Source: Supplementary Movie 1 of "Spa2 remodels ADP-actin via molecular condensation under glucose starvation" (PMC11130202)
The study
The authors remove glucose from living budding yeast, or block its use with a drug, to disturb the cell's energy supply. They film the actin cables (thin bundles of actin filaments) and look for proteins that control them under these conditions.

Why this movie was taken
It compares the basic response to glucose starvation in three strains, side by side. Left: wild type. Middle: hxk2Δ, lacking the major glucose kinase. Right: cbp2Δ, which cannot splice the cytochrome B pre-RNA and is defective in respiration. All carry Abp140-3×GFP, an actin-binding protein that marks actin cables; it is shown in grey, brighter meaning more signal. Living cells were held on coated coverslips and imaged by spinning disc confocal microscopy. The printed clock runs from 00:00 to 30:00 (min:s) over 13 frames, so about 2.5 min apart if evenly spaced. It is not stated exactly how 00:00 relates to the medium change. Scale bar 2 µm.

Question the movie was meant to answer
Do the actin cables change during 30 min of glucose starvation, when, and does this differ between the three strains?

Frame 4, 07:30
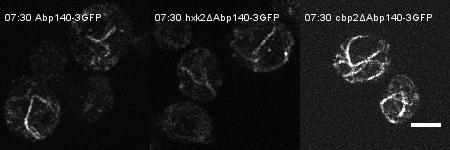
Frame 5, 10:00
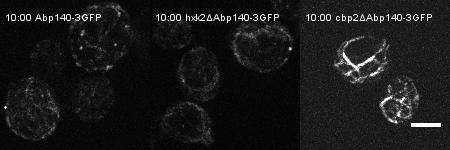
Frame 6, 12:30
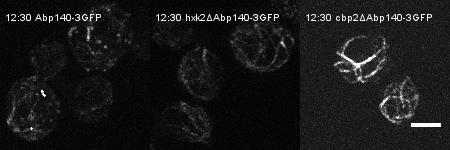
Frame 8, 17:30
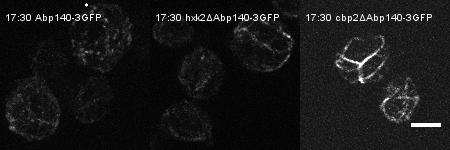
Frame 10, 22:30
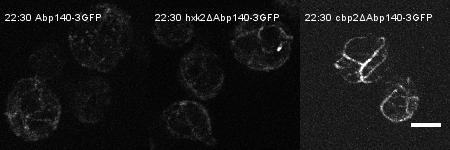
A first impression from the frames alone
Cables may be lying in the grooves around and between vacuole lobes. In the larger cell the arch, the arms and the side cable border rounded, dark spaces, and the thick Y runs between them. In the smaller cell the near-ring of 07:30 later reaches into the faint cap of the cell and becomes a taller teardrop. Established: glucose starvation can promote vacuole fusion and enlargement in yeast. Inference: vacuoles changing size or lobe number could push cables into the clefts, bring them together to bundle, set the Y geometry and stretch the ring. This is an organelle-driven alternative to crosslinker-driven remodelling and would unite both cells' patterns. Nothing here marks the vacuole.

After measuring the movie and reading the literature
Do starving yeast's actin cables outline vacuoles?
In two starving, respiration-defective yeast cells thick actin cables frame rounded dark areas, but nothing in the movie marks vacuoles, so whether vacuoles shape the cables is untested.

The test that would decide this, actin and vacuole imaged together in 3D, does not exist in these files. No opened movie (0 of 5) marks both, so any link between vacuoles and cable shape is inference.

What is seen: when yeast lose glucose, fine actin cables gather into thick bundles. In 2 of 2 cbp2Δ cells, which cannot respire, bundles frame rounded dark spaces. In one, an arch and two arms bound a space covering 0.25-0.33 of the projected cell from 07:30, without growing. In the other, a near-ring goes from 1.92 µm tall at 07:30, through 1.6-1.7 µm, to 2.53 µm at 30:00; some of this may be one cable replacing another. The images are projections through the cell, where a dark area can simply lack cables.

The paper holds an indirect control: the QUEEN sensor leaves vacuoles dark. In 2 of 2 cbp2Δ cells the main vacuole section enlarges in the first 5 min, at all three thresholds; lobes visibly merge in 1 of 2. That matches in time the emptying of the upper dark space, in a different cell, and agrees with published vacuole swelling (PMC4811765). Later the match weakens. From 07:30 to 30:00 both vacuoles end smaller while the ring enlarges. From 17:30, when most of the stretch occurs, one vacuole is flat but the other rises, so this comparison counts against a vacuole-driven ring without excluding it. These are two cells, probably single planes.

The paper's counts show that bundling needs Spa2 (Fig. 1e,f). By eye, exceptions exist: one bright arc in a cbp2Δspa2Δ cell, and arcs or forks with shorter Spa2 fragments under 2-DG. In any case, needing a bundler does not tell what shapes the bundles. Nor is shaping by the cell cortex shown, since less than half of each traced border follows the cell outline.

I favour dark spaces as regions cleared of cables by bundling (about 65%). A vacuole lying by the upper space is possible (about 25%); passive guidance in the form stated as the novel case is about 15%, and vacuoles driving both patterns about 10%.

No passage found in the text or supplements discusses vacuoles. I viewed Fig. 1 and Supp. Fig. 1 but not Figs 2-6 or Supp. Figs 2-7. I found no paper on cables arranged around vacuoles in starvation (titles and abstracts). Vph1 with Abp140 in cbp2Δ, and in a vacuole-fusion mutant, would settle it.

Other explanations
1. Cables lie against a vacuole at the upper dark space: about 25%. Full claim that changing vacuoles drive both Y and ring: about 10%. Not tested directly.
For: in 2 of 2 cbp2Δ QUEEN cells the main vacuole section enlarges from 00:00 to 05:00 (772 to 1008 px; 159 to 470 px) at 3 of 3 thresholds; small lobes become one in 1 of 2. The single hxk2Δ cell and WT cell swept did not clearly do so (672 to 673; 185 to 202 px). The timing matches emptying of the upper space in a different cell. Published starvation swelling. In the window when most of the ring stretch occurs, 17:30-30:00, 1 of 2 vacuoles also rises (347 to 453 px; 3 of 3 thresholds, but only 496 to 506 at the loosest). Fig. 1c shows some cells with vacuoles filling much of the section and some cbp2Δ cells with two or more lobes, so size and clefts do not rule it out.
Against: over 07:30-30:00 both vacuoles end smaller (965 to 732; 529 to 453 px) while ring area goes 441 to 760 px; over 17:30-30:00 the other vacuole is flat (730 to 732) while the ring goes 443 to 760. The late ring's 0.38-0.47 of the cell exceeds those two vacuole sections (about 0.19-0.23 at 30:00).
Caveats: two cells, different from the actin cells, probably single planes, so focus shift could change lobes and area.
2. Bleaching, focus or display: about 5%. Background is flat (26.8-27.6) and the upper space empties by 05:00 while bundles brighten; slow fading is real.
3. Cables tethered to the vacuole by stalled myosin V: under 5%, speculation, untested.

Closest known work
Nearest opened: PMC4811765. Same: glucose starvation raises vacuole-to-cell volume from 0.25 to 0.40 and shrinks cells about 15%. Differs: cables around vacuoles are not described in passages read, and it reports loss of filamentous actin in fixed cells. What is left as new is only the unproven link between vacuole shape and cable layout.
PMC11130202 (opened): source; Spa2-dependent bundling, persistent in cbp2Δ; no organelle geometry found.
PMC5349148 (opened): live Abp140-GFP; cables persist in respiring cells but destabilise from 15 min in rho0 cells, opposite to the cbp2Δ cells here.
PMC11062380 (opened, passages): starvation-induced vacuole fusion; not linked to actin cables in what was read.
PMC13039813 (abstract only): crosslinked actin forms rings and discs in droplets; not cells.
Searches 15, 16, 19-21, 36-38 (titles and abstracts only) found no paper on cables settling around vacuoles in starvation.

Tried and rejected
Haze as a negative vacuole stain: ring interior versus cap 31.8 vs 18.8 at 10:00 but 4.8 vs 10.8 at 30:00; ambiguous because cables cross the region and there is no positive control. Ridge-bounded faces leaked and were replaced by polar tracing, which jumps between cables in frames 5-8. QUEEN lobe counts flicker with threshold; only the visible 00:00 to 02:30 merging in one cell is used. An earlier argument that WT vacuoles grow while WT cables thin was dropped: the one WT cell swept rises at two thresholds (185 to 385 px at 0.68) but falls at the third (529 to 430). An earlier statement that thick bundles are absent without full Spa2 was narrowed after rechecking checks. Printed labels conflict with descriptions in Movies 3, 6 and 10 (left panel of Movie 10 reads Spa2(1-281), described as 1-535); I followed the descriptions.

